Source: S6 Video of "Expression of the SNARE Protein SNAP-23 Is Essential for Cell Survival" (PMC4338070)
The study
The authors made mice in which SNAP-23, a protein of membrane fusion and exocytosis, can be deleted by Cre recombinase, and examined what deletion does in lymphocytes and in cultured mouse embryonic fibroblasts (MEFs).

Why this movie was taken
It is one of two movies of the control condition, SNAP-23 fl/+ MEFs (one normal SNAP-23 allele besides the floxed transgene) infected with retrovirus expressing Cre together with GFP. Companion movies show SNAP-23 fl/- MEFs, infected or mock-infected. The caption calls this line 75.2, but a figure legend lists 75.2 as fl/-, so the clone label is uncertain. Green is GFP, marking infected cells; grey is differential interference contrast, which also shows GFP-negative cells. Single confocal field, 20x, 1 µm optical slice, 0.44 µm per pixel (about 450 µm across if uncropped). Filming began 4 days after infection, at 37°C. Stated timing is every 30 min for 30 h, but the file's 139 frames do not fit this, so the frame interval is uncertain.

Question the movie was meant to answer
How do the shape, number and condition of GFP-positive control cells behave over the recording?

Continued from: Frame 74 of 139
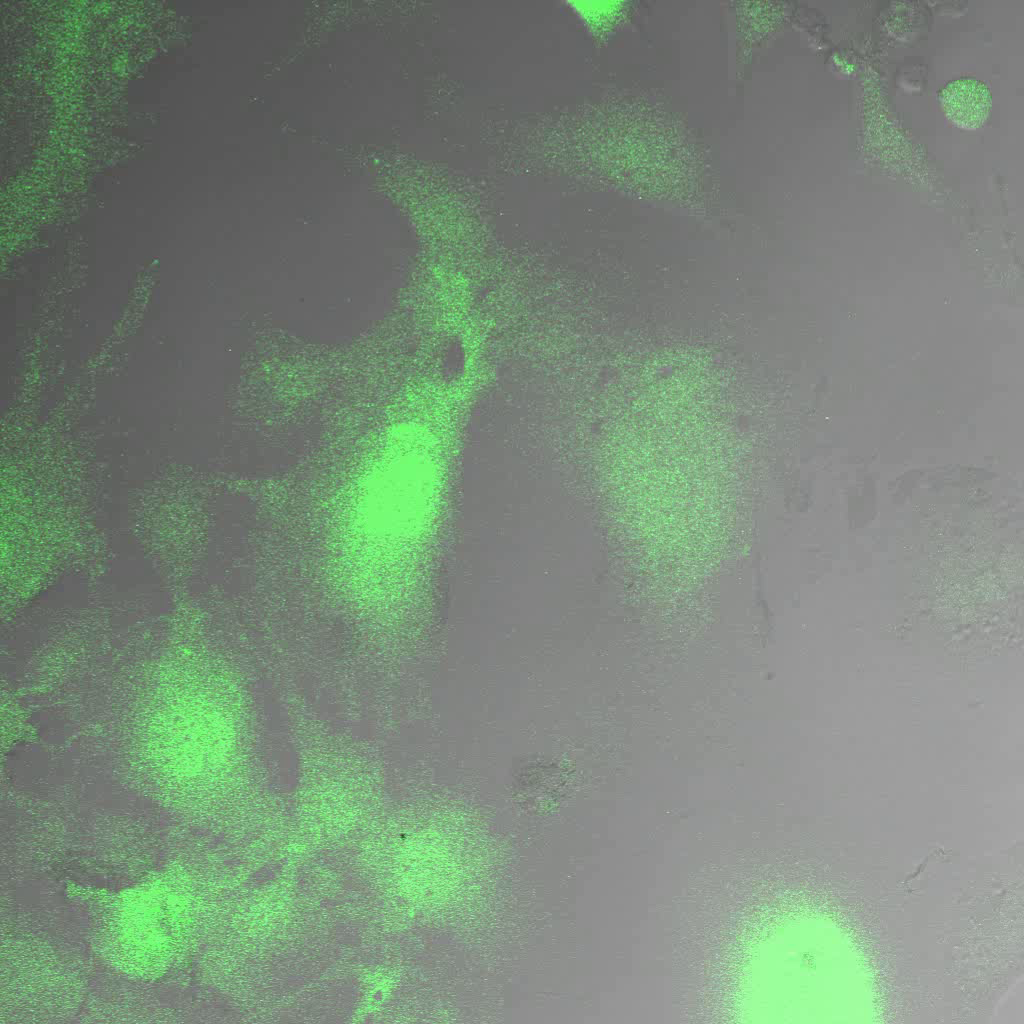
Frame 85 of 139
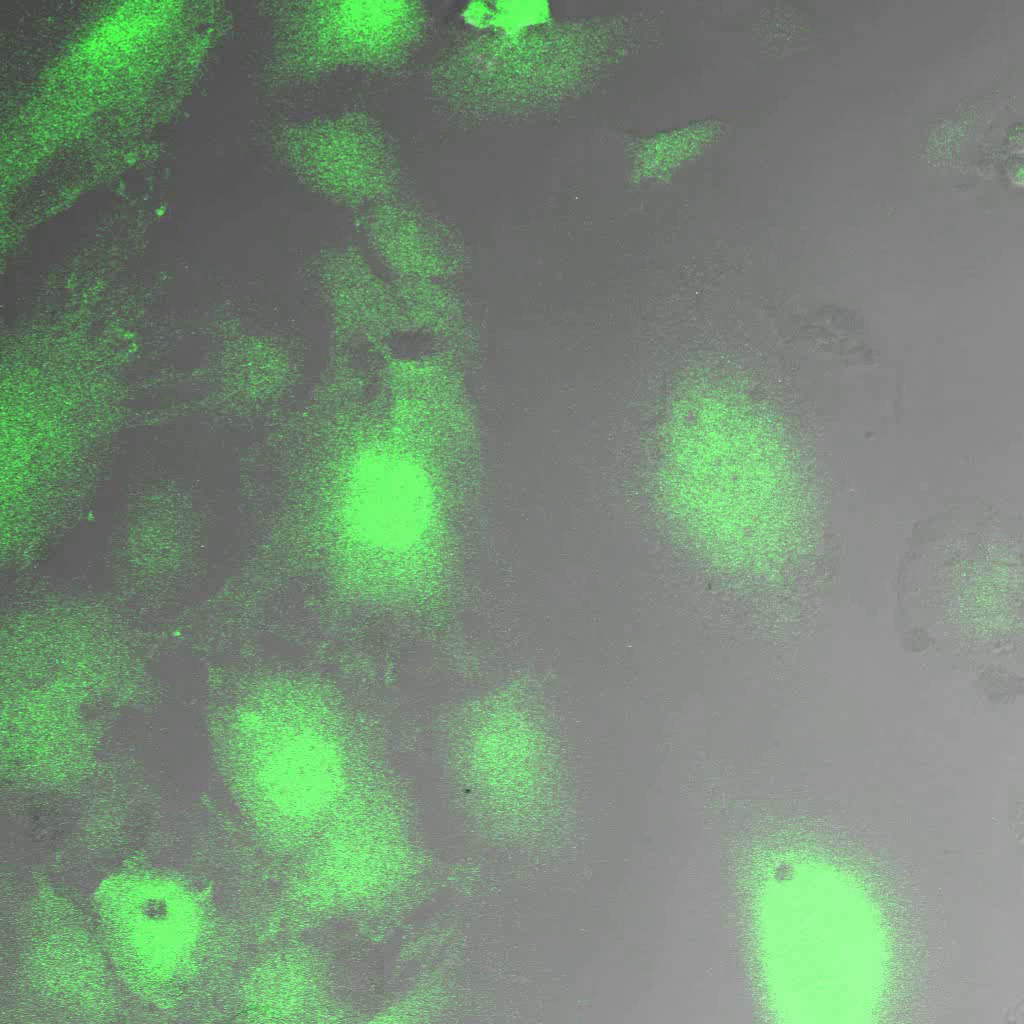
Two small fibroblasts at the upper right probably divide, while larger cells migrate as individuals and stay spread. One small cell contracts to a bright triangle, becomes two bodies joined by a narrow bridge at frame 77, and flattens into two dim cells. A separate smooth oval cell then splits into two bodies at frame 79. These respread as a brighter and a dimmer spindle and draw about 40 µm apart by frame 83, which favours completed cytokinesis over blebbing. The nearby sphere disappears toward the right edge, its fate unresolved.

In the lower group, one bright cell moves beside a dimmer one until they overlap, while a third pulls away and keeps a rounded sheet. The central chain, which looked like one long process, resolves into several small cells separated by clefts. The large central fibroblast withdraws its lower taper and becomes a compact oval; its stronger GFP probably reflects thicker cytoplasm. No second daughter emerges, as expected if its furrow regressed.

The granular remnant of the lower cell that lost its GFP drifts on as a ring of GFP-bearing specks until it meets the central fibroblast's lower edge and ceases to be distinct; engulfment is possible but not shown. One lower cell keeps a GFP-excluding hole, perhaps a vacuole or engulfed debris, but stays attached, so it is not evidently dying.

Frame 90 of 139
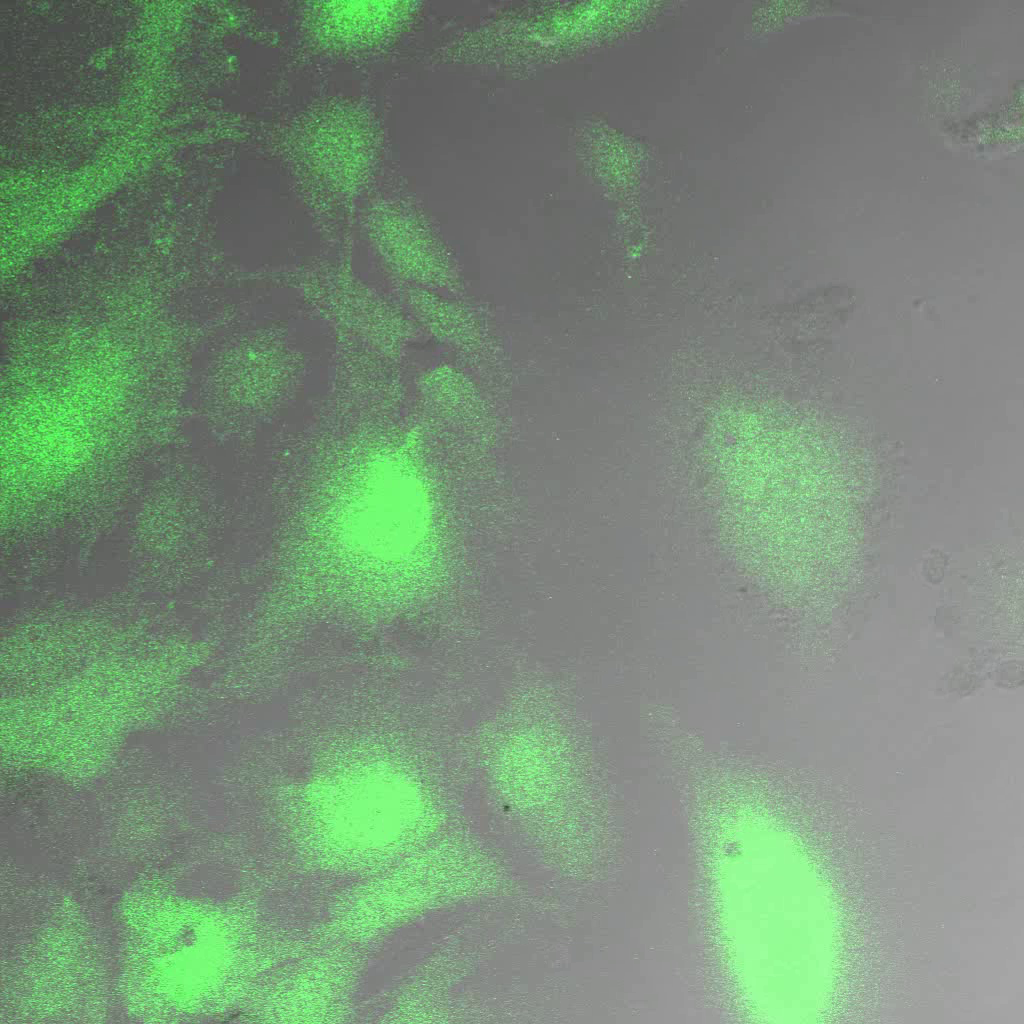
These fibroblasts keep redistributing their adhesions without any clear division. In the lower group, the bright cell draws back its upper edge, briefly leaving a thin strand like a retraction fibre, and moves over its dimmer neighbour. The two look merged, but a narrow cleft then reappears and the dimmer cell lies stretched as a band with a concave free edge. They were overlapping, not fusing, and the curved edge suggests myosin tension between end adhesions.

The large central fibroblast spreads again and regains a lower taper; its GFP weakens, probably because its cytoplasm thins. The brighter of the two upper-right spindles left by the earlier split turns, flattens and trails a beaded tail, so this daughter is alive and motile. The saturated lower cell narrows and extends a pointed process. Its GFP-excluding profile, like that in the lower-left cell, travels with it, favouring a vacuole or engulfed or attached debris over loose overlying debris. The bright blebbed body at the top edge leaves view, fate unknown.

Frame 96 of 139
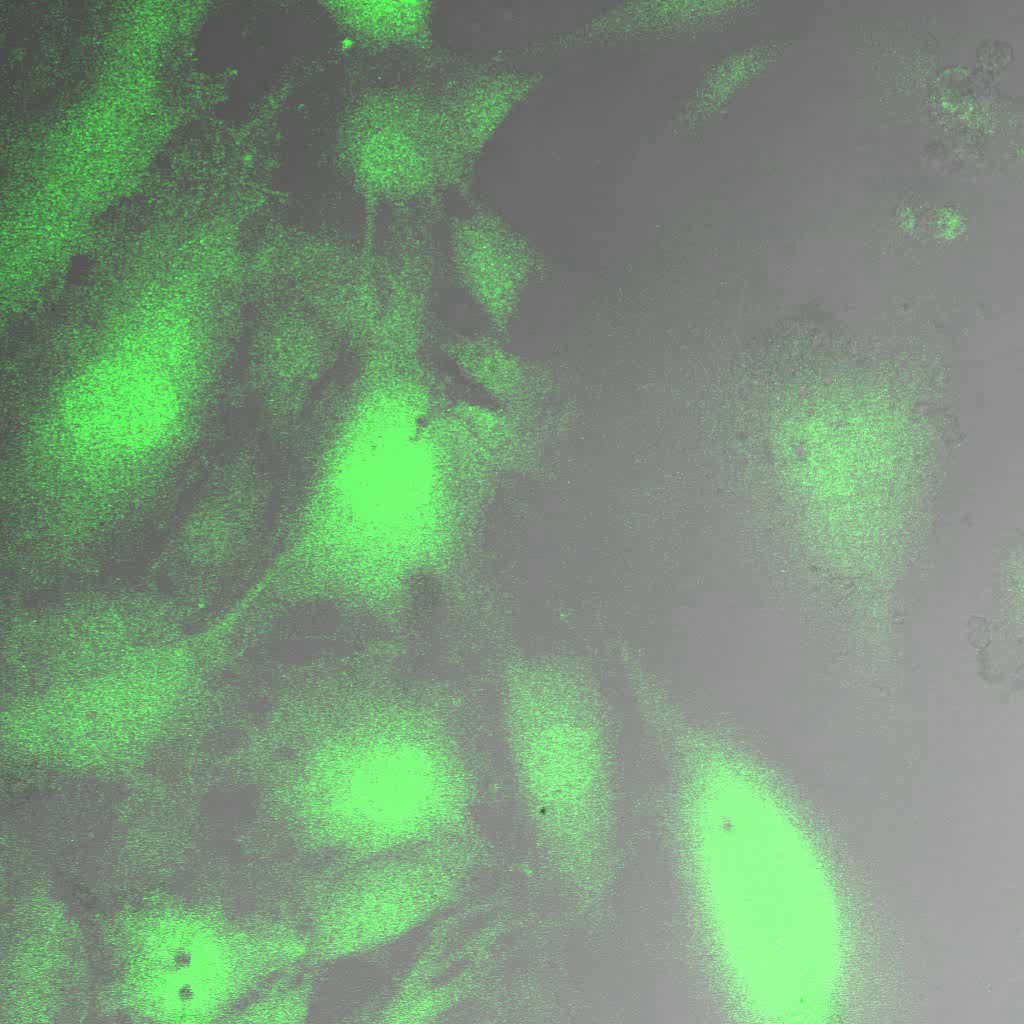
The small upper-right fibroblast shows directed migration ending in contact. It lets go of its beaded tail, leaving GFP-positive fragments that then fade from view, turns into a spindle and reaches the upper fibroblast, against which it now lies without a clear boundary. The fragments are probably membrane torn from the retracting rear. Overlap or adhesion is likelier than fusion. Another small spindle, probably its sister, follows along the top edge.

The bright fibroblast at the centre of the group narrows its broad lower-left fan to a thin process that still meets the neighbouring sheet, as expected if myosin tension draws in the rear between few adhesions. The stretched band below contracts to a lens and regains a clear boundary, confirming overlap. The lower-left cell's GFP-excluding profile becomes two, favouring vacuoles or ingested debris within a living cell.

At the right edge, a cluster of rounded, vesicle-like bodies, some GFP-positive, comes into view and disperses, probably a dying cell's remains. No division is evident.

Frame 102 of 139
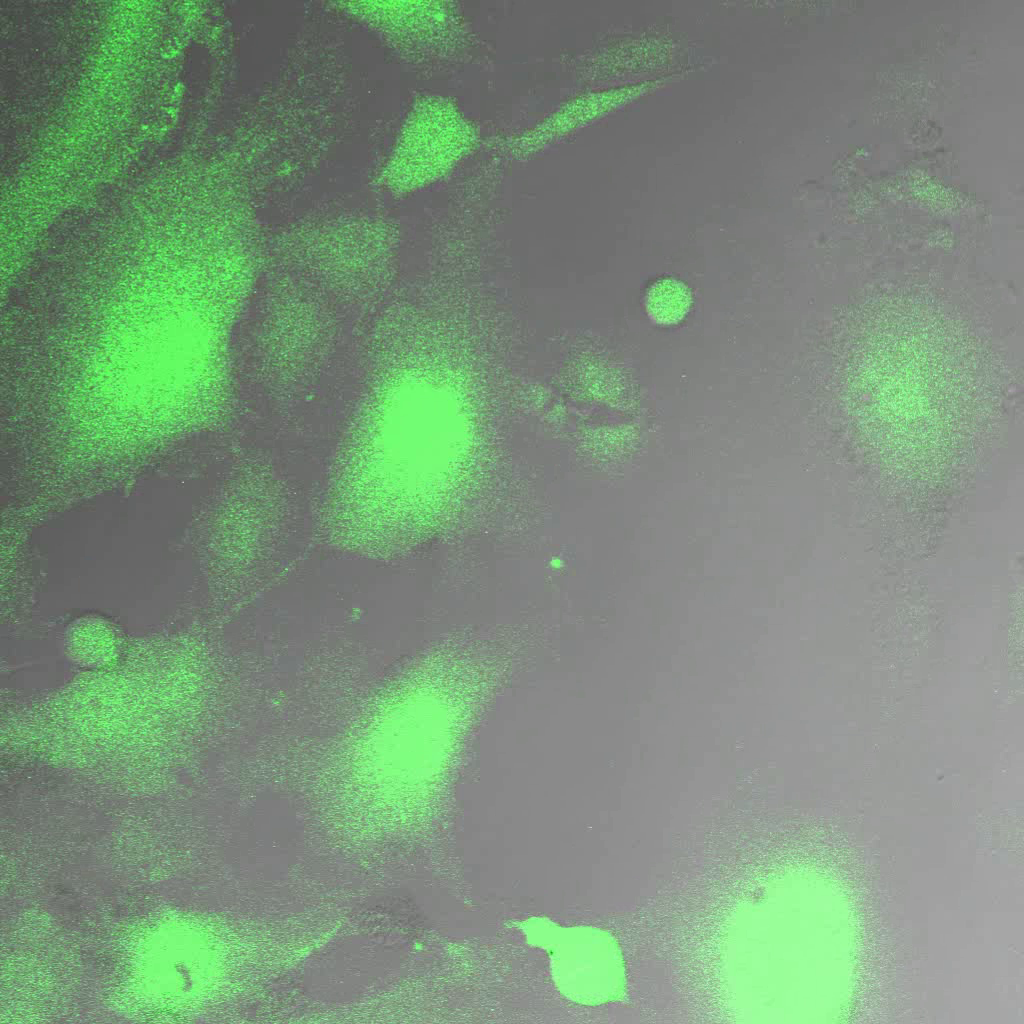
Several fibroblasts now dismantle their adhesions, and at least two round up, probably to enter mitosis. The small cell beside the central group migrates into the open space, narrows to a short spindle, then becomes a smooth sphere within one frame and stays so. On the left, a dim spread cell apparently rounds up equally fast, leaving a gap. Smooth outlines favour mitotic rounding over apoptosis, but detachment before death remains possible until they divide or respread.

The spindle beside the saturated cell slides downward with its tiny GFP-excluding spot, first holding a concave edge, then snapping into a compact body with one blunt process. Release of the last anchors under myosin tension would explain this; its stronger GFP probably reflects thickening. The central cell also loses its lower-left process after a thin fibre lingers.

The migrant that had merged with the upper fibroblast separates again, supporting contact rather than fusion. The lower-left cell's two GFP-excluding profiles become one curved profile, so they are deformable or rearranging.

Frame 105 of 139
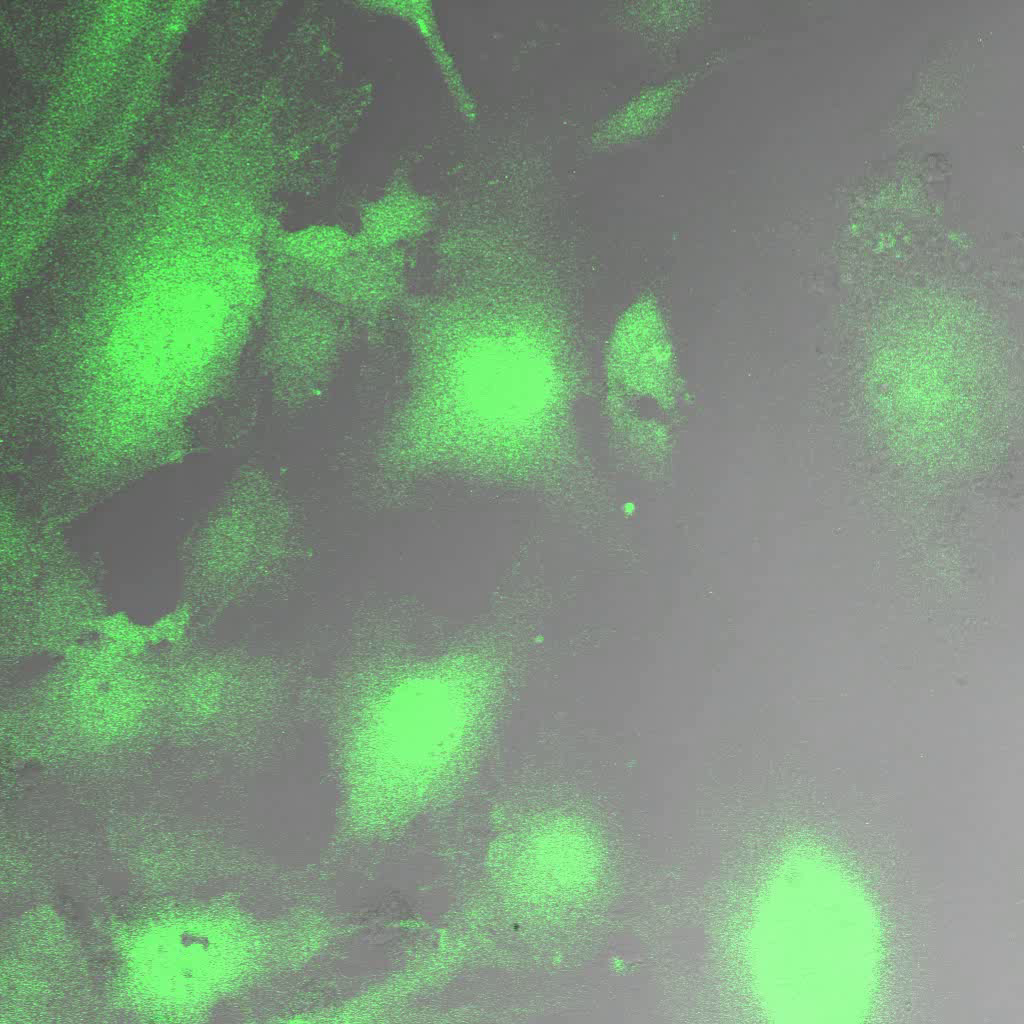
Several control fibroblasts now pass through mitosis almost together. The clearest is the upper polygonal cell: it rounds into a teardrop on thin retraction fibres, becomes two matched oval bodies by the next frame, then both attach and flatten. The compact bottom cell likewise becomes two ragged, similar-sized bright bodies. Its prior snap was therefore probably mitotic retraction, not just the tail release I proposed. One of the pair respreads, its GFP dimming as it thins; the other leaves small fragments and is no longer distinct, so it may have left the field or flattened.

The left sphere apparently gives two bodies that flatten to either side of the gap. The central sphere stays smooth, blebs into round lobes, then respreads over the small cells; cytokinetic blebbing is likely, but a second daughter is not resolved.

Rounding and splitting are fast, and respreading begins within one or two frames. Adhesion and surface rebuilding thus remain competent here, and last interval's rounding was not evidently death.

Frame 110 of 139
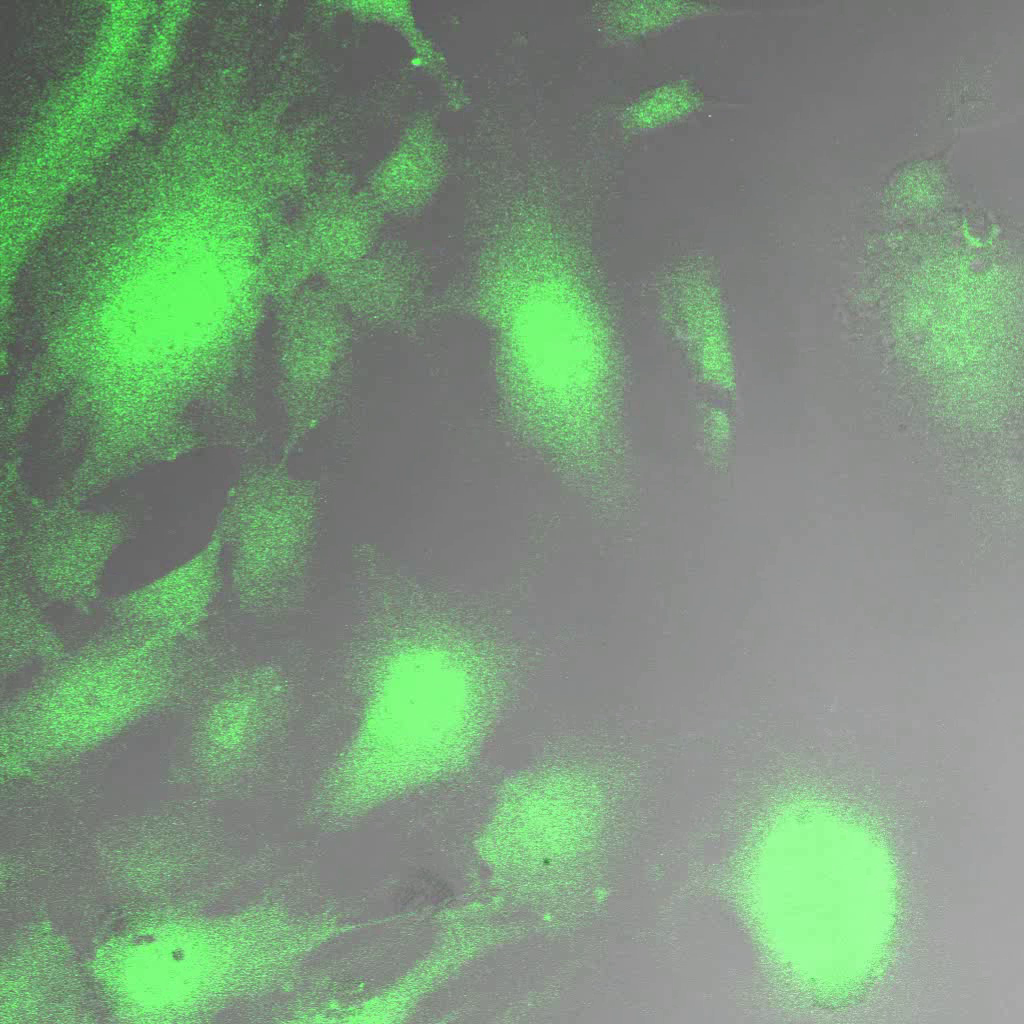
No new division is evident; these fibroblasts are polarising and migrating after the mitotic cluster. The bright central cell quickly gives up its lower-left corner, then more slowly stretches into a spindle with a lower-right taper, probably as myosin retracts one side while protrusion continues along a new axis. The narrow cell beside it thins and moves away, carrying a GFP-excluding band that nearly crosses it; this could be a vacuole, attached debris or a cleft between two cells.

Within the small-cell group, one lobe is pulled into a smooth knob, shrinks to a ragged remnant, then spreads dimly again, so this was reversible retraction rather than death. The upper spindle lengthens, then contracts to a short rod trailing a fibre.

At the right edge, a small GFP-positive body compacts and reflattens among shifting vesicle-like bodies. It may be a living, blebbing cell among remnants, weakening my reading that the whole cluster was debris. The saturated cell glides upward, still broad and smooth.

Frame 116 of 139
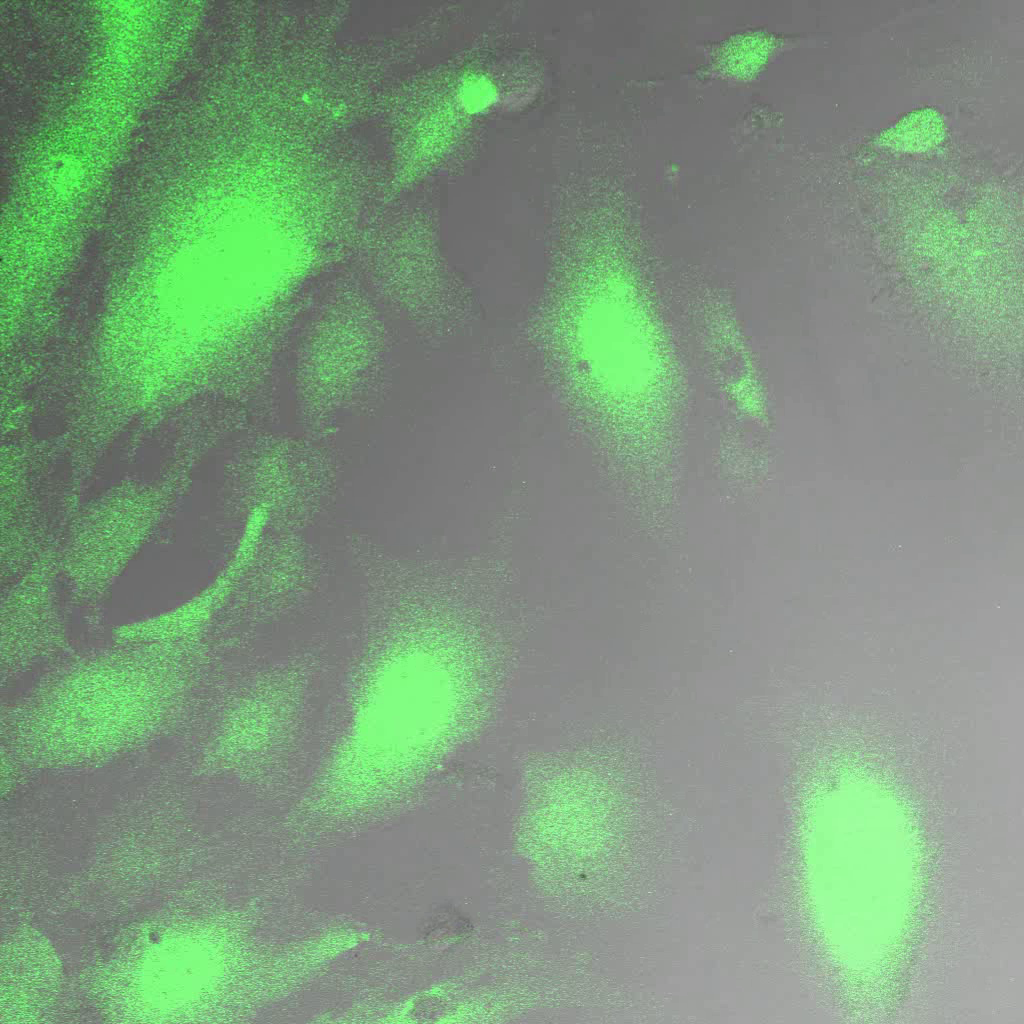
A small fibroblast beside the lower-left gap probably divides. It narrows, releases attachments with small GFP-positive fragments left behind, and rounds within two frames; an hourglass of two lobes follows, then two dim patches as it flattens. Their fast respreading favours cytokinesis, though no furrow or clean separation is resolved. Its neighbour contracts to a ragged body, stays joined by a strand, then thickens into a curved band along the gap, as expected for an edge pulled taut by myosin between end adhesions.

At the top, another cell draws in a beaded process, blebs, and compacts into a small bright sphere against a GFP-negative rounded body. This could be apoptosis, with the GFP-free body a part or neighbour whose membrane ruptured, or a separate uninfected cell; mitotic rounding remains possible. At the upper right, one of two small cells rounds at frame 113 and is gone at the next, when a granular, GFP-free body appears nearby, perhaps a ruptured cell.

The dim cell among the right-edge vesicles apparently contracts into a compact spindle, supporting its being alive. The central cell loses its side tether and gains a GFP-excluding spot, perhaps a vacuole, while remaining spread.

